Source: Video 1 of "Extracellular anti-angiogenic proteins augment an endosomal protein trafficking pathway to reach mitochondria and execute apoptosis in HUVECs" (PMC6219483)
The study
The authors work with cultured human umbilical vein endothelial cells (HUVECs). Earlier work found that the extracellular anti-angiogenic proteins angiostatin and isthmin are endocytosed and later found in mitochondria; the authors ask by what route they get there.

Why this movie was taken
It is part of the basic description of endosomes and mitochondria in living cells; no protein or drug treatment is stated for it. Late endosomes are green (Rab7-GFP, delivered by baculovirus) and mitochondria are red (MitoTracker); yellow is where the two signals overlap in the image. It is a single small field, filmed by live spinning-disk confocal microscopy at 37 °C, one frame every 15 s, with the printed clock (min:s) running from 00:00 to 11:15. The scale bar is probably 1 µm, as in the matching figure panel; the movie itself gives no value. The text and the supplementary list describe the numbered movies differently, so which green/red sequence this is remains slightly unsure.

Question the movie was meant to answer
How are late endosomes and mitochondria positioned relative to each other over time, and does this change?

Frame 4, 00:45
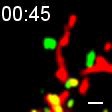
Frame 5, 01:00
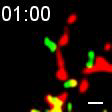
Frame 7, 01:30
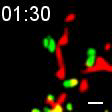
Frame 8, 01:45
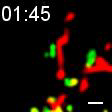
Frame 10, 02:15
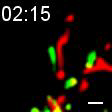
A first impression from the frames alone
A late endosome may take a MitoTracker-positive patch from a mitochondrion: contact, patch, lift-off, then patch in its centre. Seen: the endosome starts with almost no MitoTracker except at its touching edge. Overlap grows at its base from 01:00 and is a patch distinct from the tubule by 02:30. The endosome lifts off with the patch by about 03:15. At 05:00-05:15 the patch lies centrally with Rab7 signal around it, and it then spreads through much of the body. The mitochondrion's thin arm beneath it shortens from about 03:15. Inference: this order fits piecemeal uptake of mitochondrial material, or capture of a mitochondria-derived vesicle, better than simple overlap, which should stay with the tubule. It also runs opposite to the endosome-to-mitochondrion direction the study asks about. A fragment above or below the endosome, or dye entering an acidic endosome, could look similar.

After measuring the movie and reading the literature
An endosome gains and keeps mitochondrial dye
In one living human endothelial cell, one late endosome (a compartment that sorts material for digestion) with almost no mitochondrial dye touches a mitochondrion, gains a small dye-filled patch at the touching end, and still carries dye when it stands clearly apart from the mitochondrion about nine minutes later.

This is one event in one cell. What would decide it cannot be tested here: no z-stack, no protein marker of mitochondrial matrix or outer membrane, no lysosome or autophagy marker. Two tests that could be run went against parts of the reader's account. Looking for a bright bridge in every direction, the red patch is separate from the mitochondrion in only 1 of 29 frames between 02:30 and 09:30, but in 6 of 7 from 09:45 on. And the mitochondrion's area does not fall when its arm shortens; the arm later re-extends.

What is seen is still more than overlap. At 00:15-00:30 the endosome is bright for Rab7 while its red signal (13-14 of 255) equals that of pure-green objects. From 01:00 red appears at the end touching a thin mitochondrial arm, where a knob seems to rise into the endosome base. From 02:30 the patch and the arm below form two peaks, although the patch stays bridged to the mitochondrial body at its side. Red content, scaled to a nearby tubule, rises about tenfold by 02:00-02:15 and then fluctuates. Blur is unlikely, as background on the mitochondrion's other side is near zero, and the rise does not follow frame brightness. At 09:45-11:15 the endosome stands clearly, though not completely, apart and still carries its red. The other large endosome that starts without red and touches a mitochondrion keeps red mainly at the contact, so the count is 1 of 2.

Capture of a mitochondrial piece leads, at about 40%. A fragment stuck to, above or below the endosome is nearly as likely (30%): such pairs are documented (PMC5670236), and the patch moves from base to centre and back. Fusion with one of the double-positive endosomes already present is possible, since the endosome is two-lobed at 01:00 and faintly red at 00:00. Movement of dye alone remains open.

The paper's Fig. 2c shows this endosome turning yellow-green, but its arrow follows another and the text read does not mention it. Its model draws transfer only towards mitochondria, although its lipid-mixing assay works with either partner labelled. The nearest known result is direct delivery of MitoTracker-positive vesicles into apposed lysosomes in resting cells (PMC7616637). What would be left as new is a Rab7 late endosome as receiver in an unstressed endothelial cell, seen once and not clearly repeated in the two other movies.

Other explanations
(1) A mitochondrial fragment or bud stuck to, or lying above or below, the endosome: about 30%. For: small mitochondria bound to and moving with lysosomes are documented (PMC5670236); the patch shifts base-centre-base and was bridged to the mitochondrial body for minutes. Against: it stays within the green outline, also after separation.
(2) Fusion or overlap with another, already red-positive late endosome, or pre-existing red turning into focus: about 18%. For: several double-positive objects exist at f1, the endosome is two-lobed at f5, slight red at f1. Against: the base has almost no red at f3, and the gain is at the contact side.
(3) Dye alone transferred, or entering an acidic endosome: about 7%. For: MitoTracker can transfer without mitochondria between cells (abstract). Against: begins as a local patch; the left endosome's tail mostly stays at 6-19.
(4) The paper's idea, merging into a hybrid, with exchange before parting: about 3%. For: the source reports lipid mixing in vitro from either labelled partner. Against: they separate.
(5) Blur, bleed-through, drift or scaling: about 2% (a check argues against).

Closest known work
PMC7616637 (opened), the nearest: in resting cells MitoTracker CMXRos-positive, matrix- and outer-membrane-negative vesicles of about 0.5 µm pinch off mitochondria directly into apposed dextran-labelled lysosomes, seen live with rising MitoTracker in the lysosome. Same: dye, no stress, size, delivery at contact. Differs: lysosomes not Rab7-GFP endosomes, other cells, and cargo markers and CLEM that are absent here. Left as new, if real: the receiver is a Rab7 late endosome in an unstressed HUVEC, seen once.
PMC5290275 (opened): whole mitochondria enter Rab5 endosomes that mature to Rab7 after FCCP with Parkin. Differs: damage, whole organelle.
PMC11893173 (opened): occasional MitoTracker signal in SNX10 endosomal vesicles moving along mitochondria in control cells, more in hypoxia mimics. Differs: marker, no contact-to-departure sequence in the passages read.
PMC5670236 (opened): small mitochondria bound to and moving with lysosomes, or passed between them; supports the stuck-fragment rival.
PMC10916030 (abstract only): Rab7 controls delivery of mitochondria-derived vesicles to late endosomes.
PMC10917768, PMC13030966 (abstracts only): MitoTracker is not a reliable cargo marker.

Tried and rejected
A check distance measurement used the wrong mitochondrial component and was discarded; redone in a check. Rejected as causes: GFP bleed-through, lateral blur, frame brightness. Rejected parts of the reader's account: lift-off by 03:15 (fails the all-direction test); arm shortening as lost mass (area stable, arm re-extends); one-way spread (red returns to the base in f32-35). Not usable: Rab7 around the patch (saturated); co-movement (favourable but biased by the mask, and not significant in y from f19). My earlier wording of a 'dark gap' at 10:15-10:45 rested on a straight line; with the stricter smoothed test the bridge is still 47-57% of the patch peak, so it is a clear but partial separation. The left endosome is an imperfect control: upper-half red jumps to 104 and 90 in f31 and f39, probably when the outline loses the tail (inference). Video 3 red spot not counted as a repeat.

